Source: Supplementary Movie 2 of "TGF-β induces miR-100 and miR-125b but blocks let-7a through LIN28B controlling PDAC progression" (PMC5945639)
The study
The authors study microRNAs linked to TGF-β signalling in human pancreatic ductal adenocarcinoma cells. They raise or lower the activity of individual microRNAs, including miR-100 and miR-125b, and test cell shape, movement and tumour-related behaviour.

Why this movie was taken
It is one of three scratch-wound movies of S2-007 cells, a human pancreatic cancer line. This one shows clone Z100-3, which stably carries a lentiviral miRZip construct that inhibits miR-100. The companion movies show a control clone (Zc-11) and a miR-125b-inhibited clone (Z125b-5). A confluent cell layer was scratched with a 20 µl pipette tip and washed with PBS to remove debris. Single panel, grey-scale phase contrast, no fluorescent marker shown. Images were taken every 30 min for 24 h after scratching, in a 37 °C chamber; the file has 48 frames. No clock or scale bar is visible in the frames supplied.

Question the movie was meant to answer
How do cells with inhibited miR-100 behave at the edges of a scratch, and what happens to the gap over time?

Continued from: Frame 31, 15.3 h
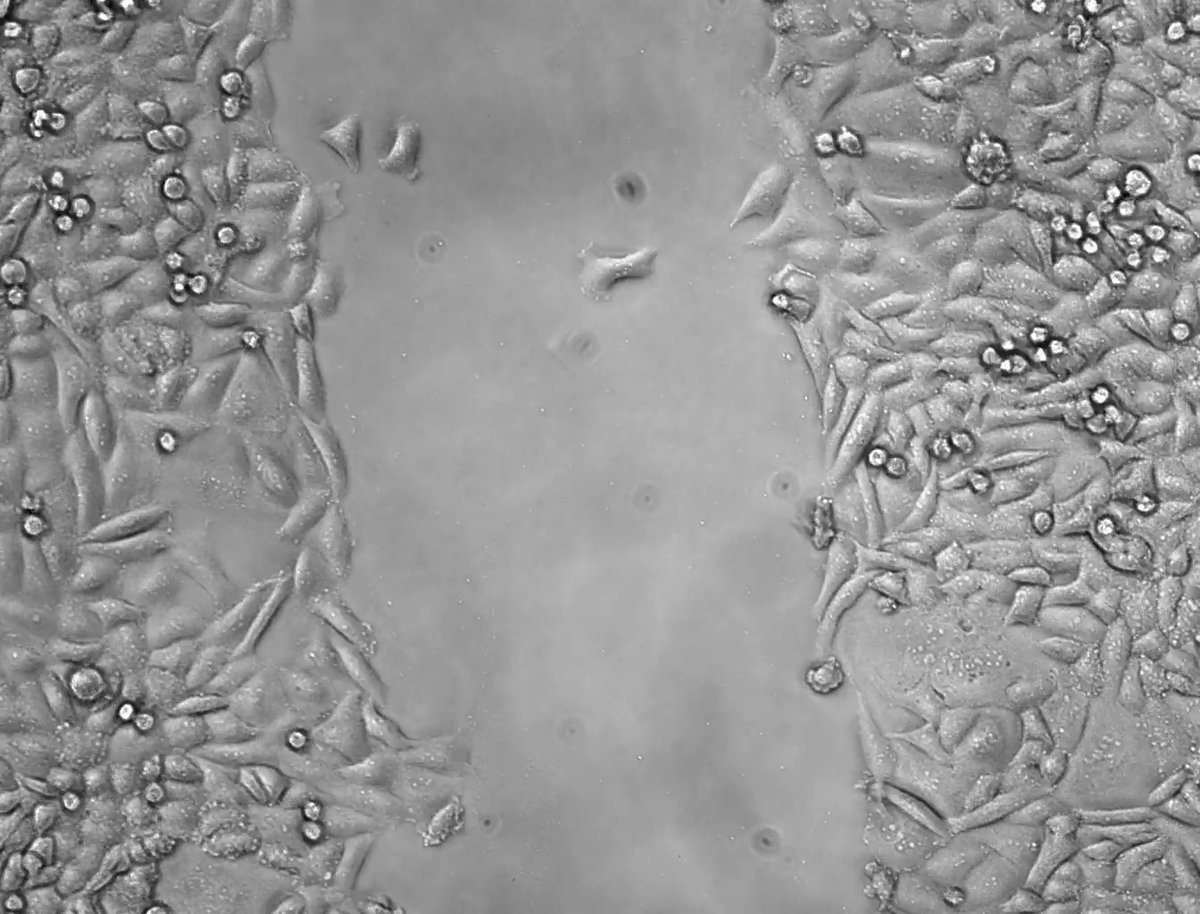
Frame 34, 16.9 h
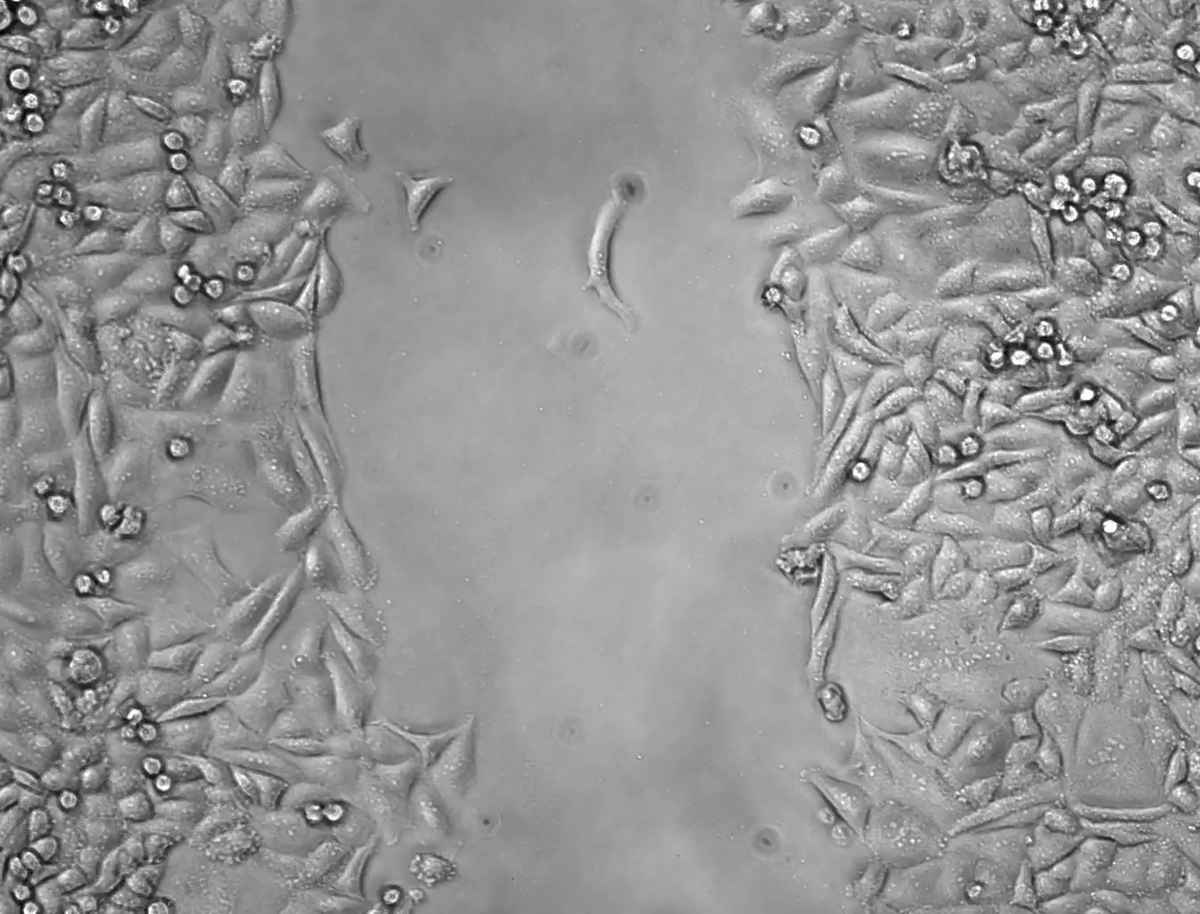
The freed cell has lost its heading into the gap, so escape has not become directed migration. It contracts by 15.8 h, re-extends at right angles to its earlier axis by 16.3 h, and by 16.9 h is a long, curved spindle lying along the gap. Opposed ends probably compete for traction, and without neighbours little may bias its polarity. The outer upper straggler goes through a similar cycle, contracting by 16.3 h and respreading by 16.9 h, and shifts along the gap away from the inner one.

The lower left front is consolidating: cell bodies fill the earlier lamella as angular cells, joined by a concave edge that suggests contractile tension between adhesions, but the tip gains almost nothing. The granular cell below moves farther along the margin, still compact. Behind the left margin, cells draw apart around a smooth area whose border is curved by 16.9 h, either an opening pulled out by tension or an extremely thin cell.

On the lower right edge, a blebbed cell mass at 16.3 h gives way by 16.9 h to elongated cells pointing into the gap. Transient contraction or division is possible. In the left sheet, two neighbouring cells rounded at 16.3 h each become two by 16.9 h, so proliferation continues while the gap stays wide.

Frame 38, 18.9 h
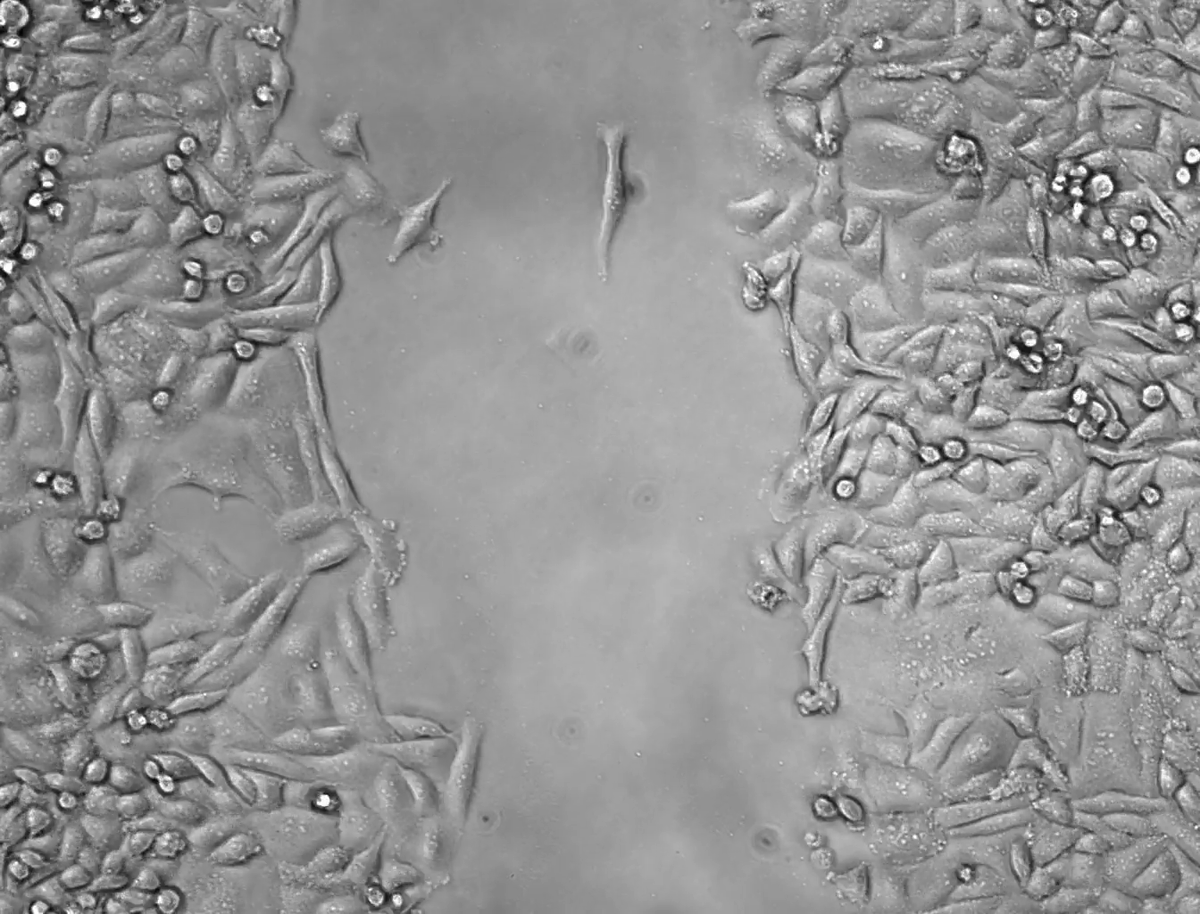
The wound edge still advances by short, local bursts. On the middle right margin, where slender cells had lain along the edge, a broad, ruffled lamella appears by 18.4 h and holds at 18.9 h. Renewed Arp2/3-driven protrusion is the likely cause. On the middle left, an edge cell also spreads a thin, granular lamella. The lower left tip cell, by contrast, narrows and turns along the margin, so this front stalls, presumably as tension along the concave edge outweighs protrusion.

The freed cell is moving, but parallel to the wound edges. It shortens by 17.9 h as its rear is pulled in, and by 18.4 h bears a fan-shaped lamella at its front and a thin tail behind. Its body has then moved about half a cell length along the gap since 16.9 h, with almost no progress across it. This is clear front-rear polarity without a heading toward the opposite sheet. By 18.9 h it is stretched and its body has stopped advancing. The outer upper straggler elongates with little travel.

Division reaches the edge: a lower right marginal cell rounds by 17.9 h and is two oval cells by 18.9 h, temporarily removing a protruding cell. A deeper right-sheet cell rounds at 17.4 h and becomes two by 17.9 h. The gap remains wide.

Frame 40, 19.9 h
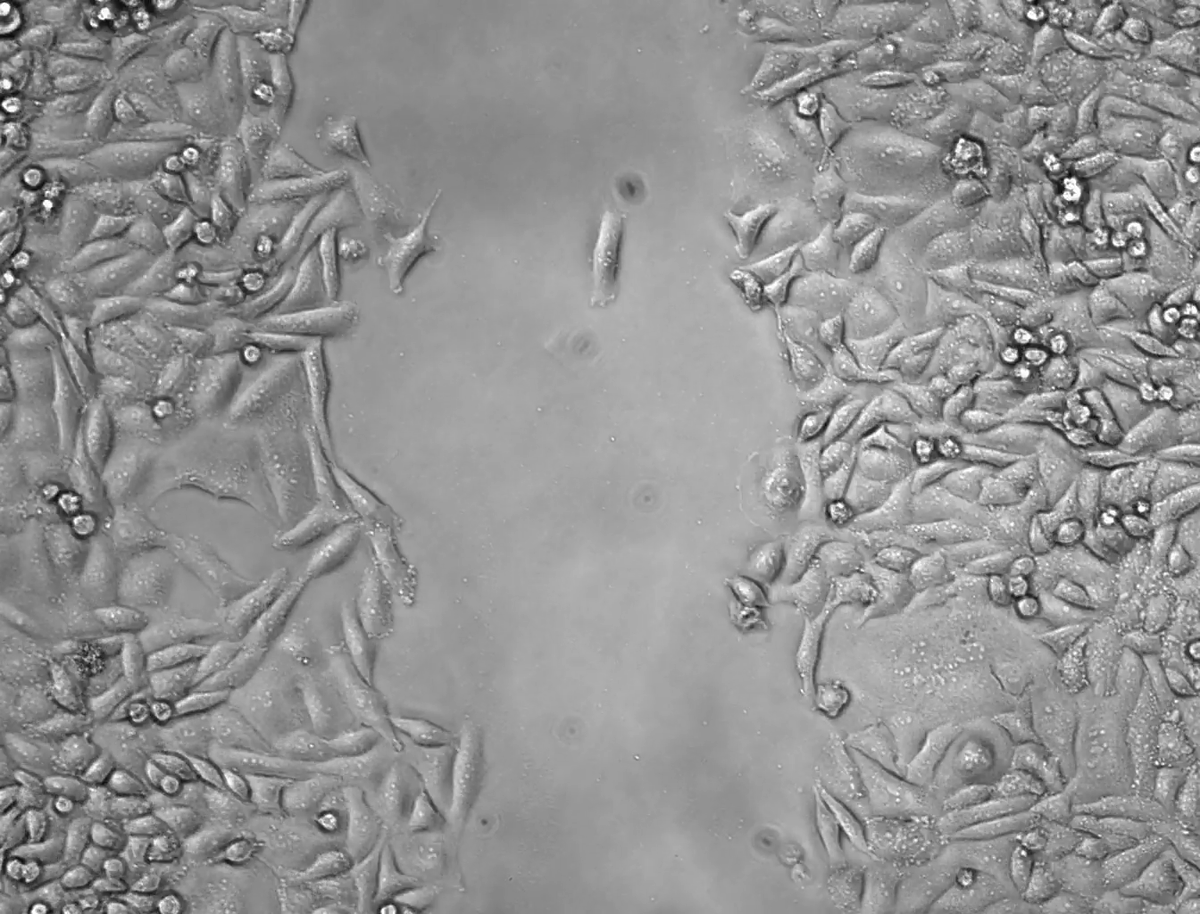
The gap keeps closing at about its average pace, although protrusion and contraction stay local. On the middle right edge, the cell behind the new lamella moves its body outward by 19.4 h. By 19.9 h it is domed within a thin, nearly circular skirt. Such spreading in several directions favours adhesion over directed traction; the thickening could also precede mitosis. The middle left lamella narrows into a granular point along the margin, so its push is short-lived.

Division removes edge cells only briefly: the lower right daughters reattach and become spindles by 19.4 h, mostly lying along the wound. A deeper right-sheet cell also domes, possibly before mitosis. In the lower left sheet, a large cell that has stayed rounded since the start becomes a dark, granular mass by 19.4 h, suggesting death rather than division.

The freed cell reverses. Its fan-shaped front is gone by 19.4 h, the opposite end broadens, and by 19.9 h its body has moved back most of the distance it had gained. Collapse of one front and growth at the former rear would do this; actomyosin contraction probably pulls in the losing end. It still does not cross the gap. The outer upper straggler contracts and re-extends with little travel.

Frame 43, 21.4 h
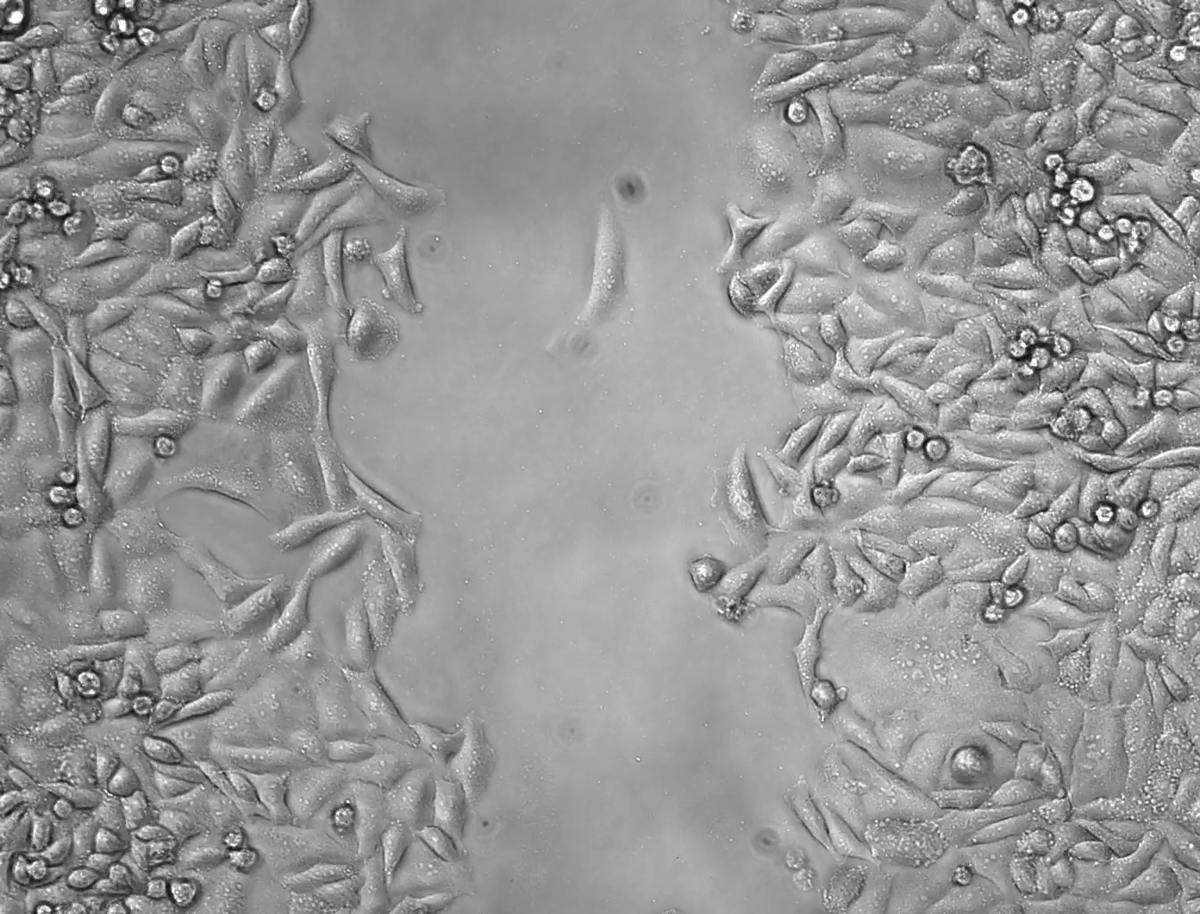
The right front gains ground again because one edge cell has regained front-rear polarity. The domed cell with the near-circular skirt flattens by 20.4 h, then shifts outward as a crescent, its body across the direction of travel and its lamella facing only the gap. I suggested its thickening might precede mitosis; this weakens that. Followers fan out behind it with spaces opening between them, so they are pulled along with loosened contact. Just below, another edge cell pushes out on a stalk and becomes domed, probably contracting. Farther up, a compact granular cell spreads by 20.4 h.

On the upper left, a spindle extends beside the inner straggler, while the outer straggler drifts slightly back toward the sheet. Below them, an edge cell contracts into a ruffled, then smoother dome. The freed cell lengthens with little travel.

In the lower left sheet, a cell rounds by 20.4 h and is two by 20.9 h. The deep right-sheet cell rounds further but has not divided.

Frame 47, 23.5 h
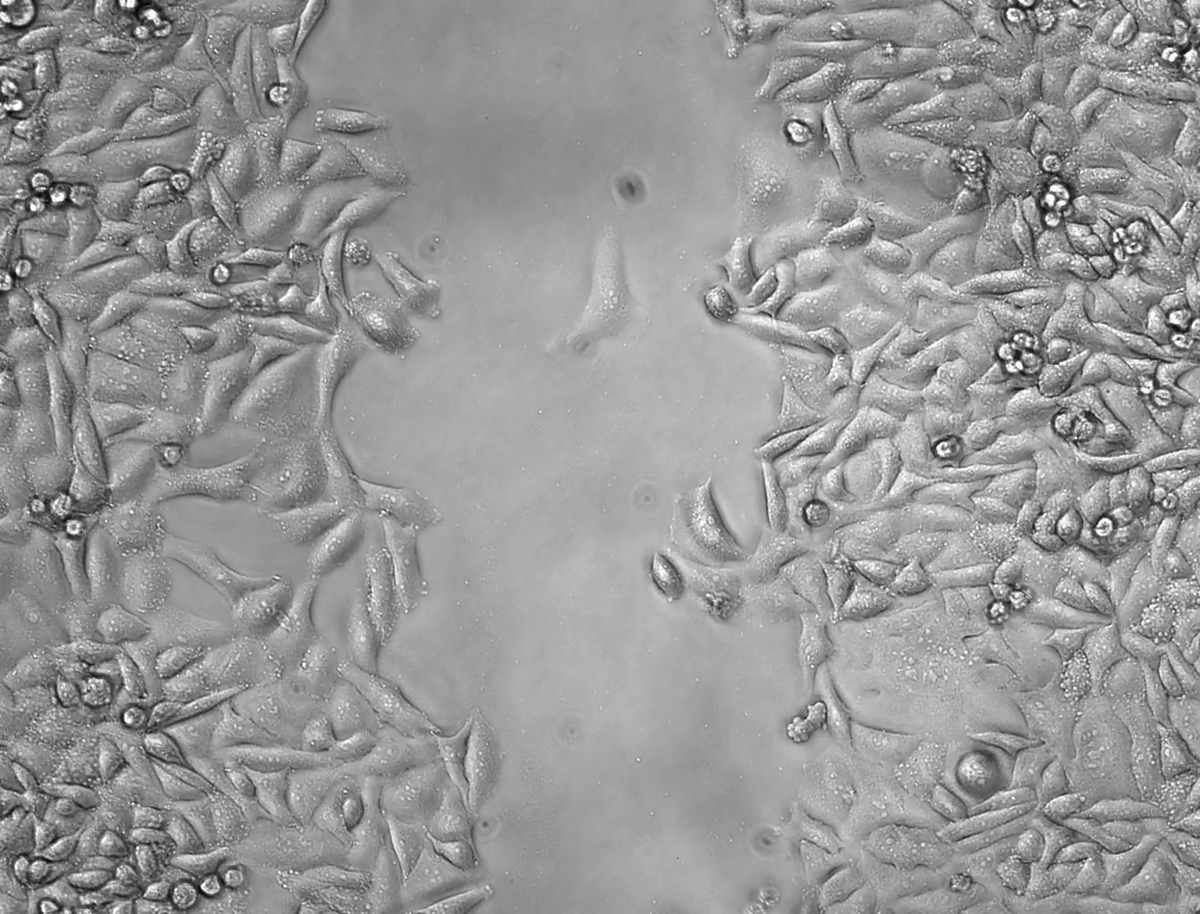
The wound is still open at 23.5 h, covering just over a quarter of the field, as individual edge cells advance faster than the sheet can follow. On the middle right margin, the crescent-shaped cell keeps its lamella toward the gap and moves outward, opening a cleft behind it while its lower end stays near its neighbours. The domed cell below flattens by 22.0 h and rounds up again by 22.5 h, supporting contraction; by 23.5 h it is a compact oval with no visible link to the sheet. Traction is probably straining junctions faster than followers can respond.

The freed cell spreads into a triangle with a broad lower end, but still crosses little of the gap. On the upper left, the outer straggler stays distinct as an angular cell in front of the margin and moves along it until it lies against the domed edge cell, so it is meeting the front without yet merging. On the lower right edge, a blebbed body at the end of a spindle changes shape but never spreads, so it is probably a dying or damaged cell carried by its neighbour.

The deep rounded cell remains undivided, making ordinary mitosis less likely than delayed mitosis or injury. Cohesion, escape and division coexist here. The companion control wound has closed by this time, so closure here is slow, but one wound of each clone cannot by itself assign the cause to miR-100 inhibition.

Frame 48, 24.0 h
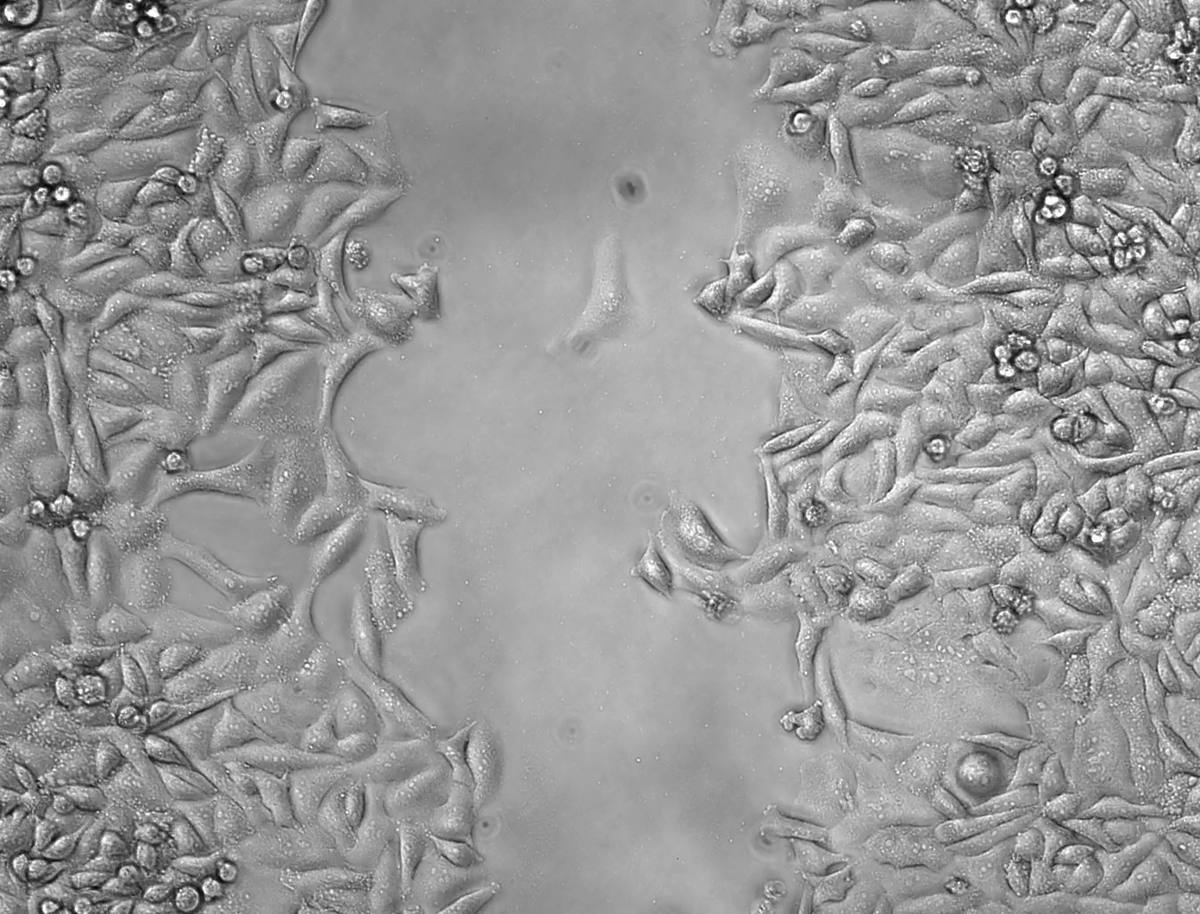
Several edge cells have switched from contraction back to spreading, so the margin is still active, though half an hour is too short for this to narrow the gap much. The compact oval cell off the middle right edge becomes angular, with one point toward the gap and a process toward the granular clump beside the sheet. It is therefore viable; a thin tether may have persisted while it was round, or contact was remade. The crescent-shaped cell moves outward and tapers back to a follower that has elongated toward it, consistent with traction passing through a remaining junction. At the right lobe, the compact tip cell also sharpens into the gap. On the upper left, an edge cell fills a notch with a thin lamella, while the outer straggler draws up into a compact, angular shape against the domed edge cell.

Just behind the right edge, angular cells become domed, and a smooth round cell turns blebbed, possibly dying. The freed cell and the deep rounded cell barely change. The wound is open when the movie ends, with a little over half of its starting area still bare.

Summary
The S2-007 sheets narrow the wound by protrusion and traction at their edges, presumably driven by actin and integrins, while junctions couple leaders to followers. From 0 to 2.6 h, cut edge cells recover and spread, mainly on the right. Closure is slowest from about 2.6 to 7.7 h, at roughly 0.5% of the field per hour, while the first rows advance as connected fronts and deeper cells lag; afterward it averages about 1% per hour. From about 7 h, progress is patchy: a lobe forms on the right and a leader reaches out by 11.7 h. The leader separates briefly at 12.8 h, touches a follower again, and breaks free by 14.8 h. It then migrates along the gap, reversing at about 19 h, with almost no progress across it. Viable stragglers spread, and one apparently joins the left front. From 18 h, edge cells alternate between lamella extension and contraction. One crescent-shaped cell travels outward while followers stretch behind it. Many marginal cells change from compact or polygonal to spindle-shaped, with concave edges suggesting tension between adhesions. Divisions occur throughout, from about 3 to 4.6 h onward and at the edge around 18 h, alongside probable deaths, so closure combines migration with cell turnover. At 24.0 h the wound is still open.

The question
Largely answered for behaviour, only partly for cause. In miR-100-inhibited cells the edges remain viable, spread, divide and advance mainly as uneven, connected fronts, with occasional leaders and one lasting detachment. The gap falls from about 49% of the field at 0.0 h to 26% at 24.0 h, a loss of nearly half its area. In the companion movies, the control Zc-11 gap falls from about 45% to about 1% by roughly 17 h and then closes, while the miR-125b-inhibited gap falls from about 53% to 33% and stays open. The miR-100-inhibited wound is therefore clearly slower than this control wound, as is the miR-125b one. Control edges also send out leaders and cells ahead of the front, so these are not peculiar to this clone. Each movie is one wound of one clone, with different starting widths and cell packing, so these movies alone do not prove that miR-100 inhibition is the cause. The direction may depend on tissue: in mammary tumour cells, miR-100 lowers E-cadherin yet suppresses motility and invasion (PMC3937226), whereas here its inhibition accompanies slower closure. Division also adds cells, so gap width alone does not measure migration.

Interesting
First, the freed leader polarises, moves along the gap from about 17 to 18.4 h and then turns back, whereas the crescent-shaped edge cell, near its followers, keeps facing the wound. The freed cell is motile but lacks a heading. In other sheets, stress carried by adherens junctions helps polarise cells toward free space (PMC4902125), so neighbour contact may supply the direction. Confidence is low, with one cell of each kind. Tracking many cells with a Rac reporter, with and without cadherin blockade, would test this.

Second, a smooth area within the left sheet, behind the margin, enlarges from about 14 h, has a curved border by 16.9 h and persists at 24.0 h. It could be an opening pulled out by tension, or an extremely thin cell. Confidence in the appearance is moderate, but low in the cause. Membrane and junction labelling, plus myosin inhibition, would distinguish these.

Third, very large flat cells have different fates. One rounds at 2.6 h and gives several unequal bodies by 4.6 h, one of which spreads again, suggesting multipolar division; another collapses at about 13 h; and a separate deep cell remains rounded without dividing to the end. Polyploidy with mitotic delay is a reasonable guess, and multipolar mitoses in other cancer cells are often prolonged (PMC2289843). Confidence is low. DNA-content measurement, senescence staining and a histone reporter, compared with Zc-11, would test it.

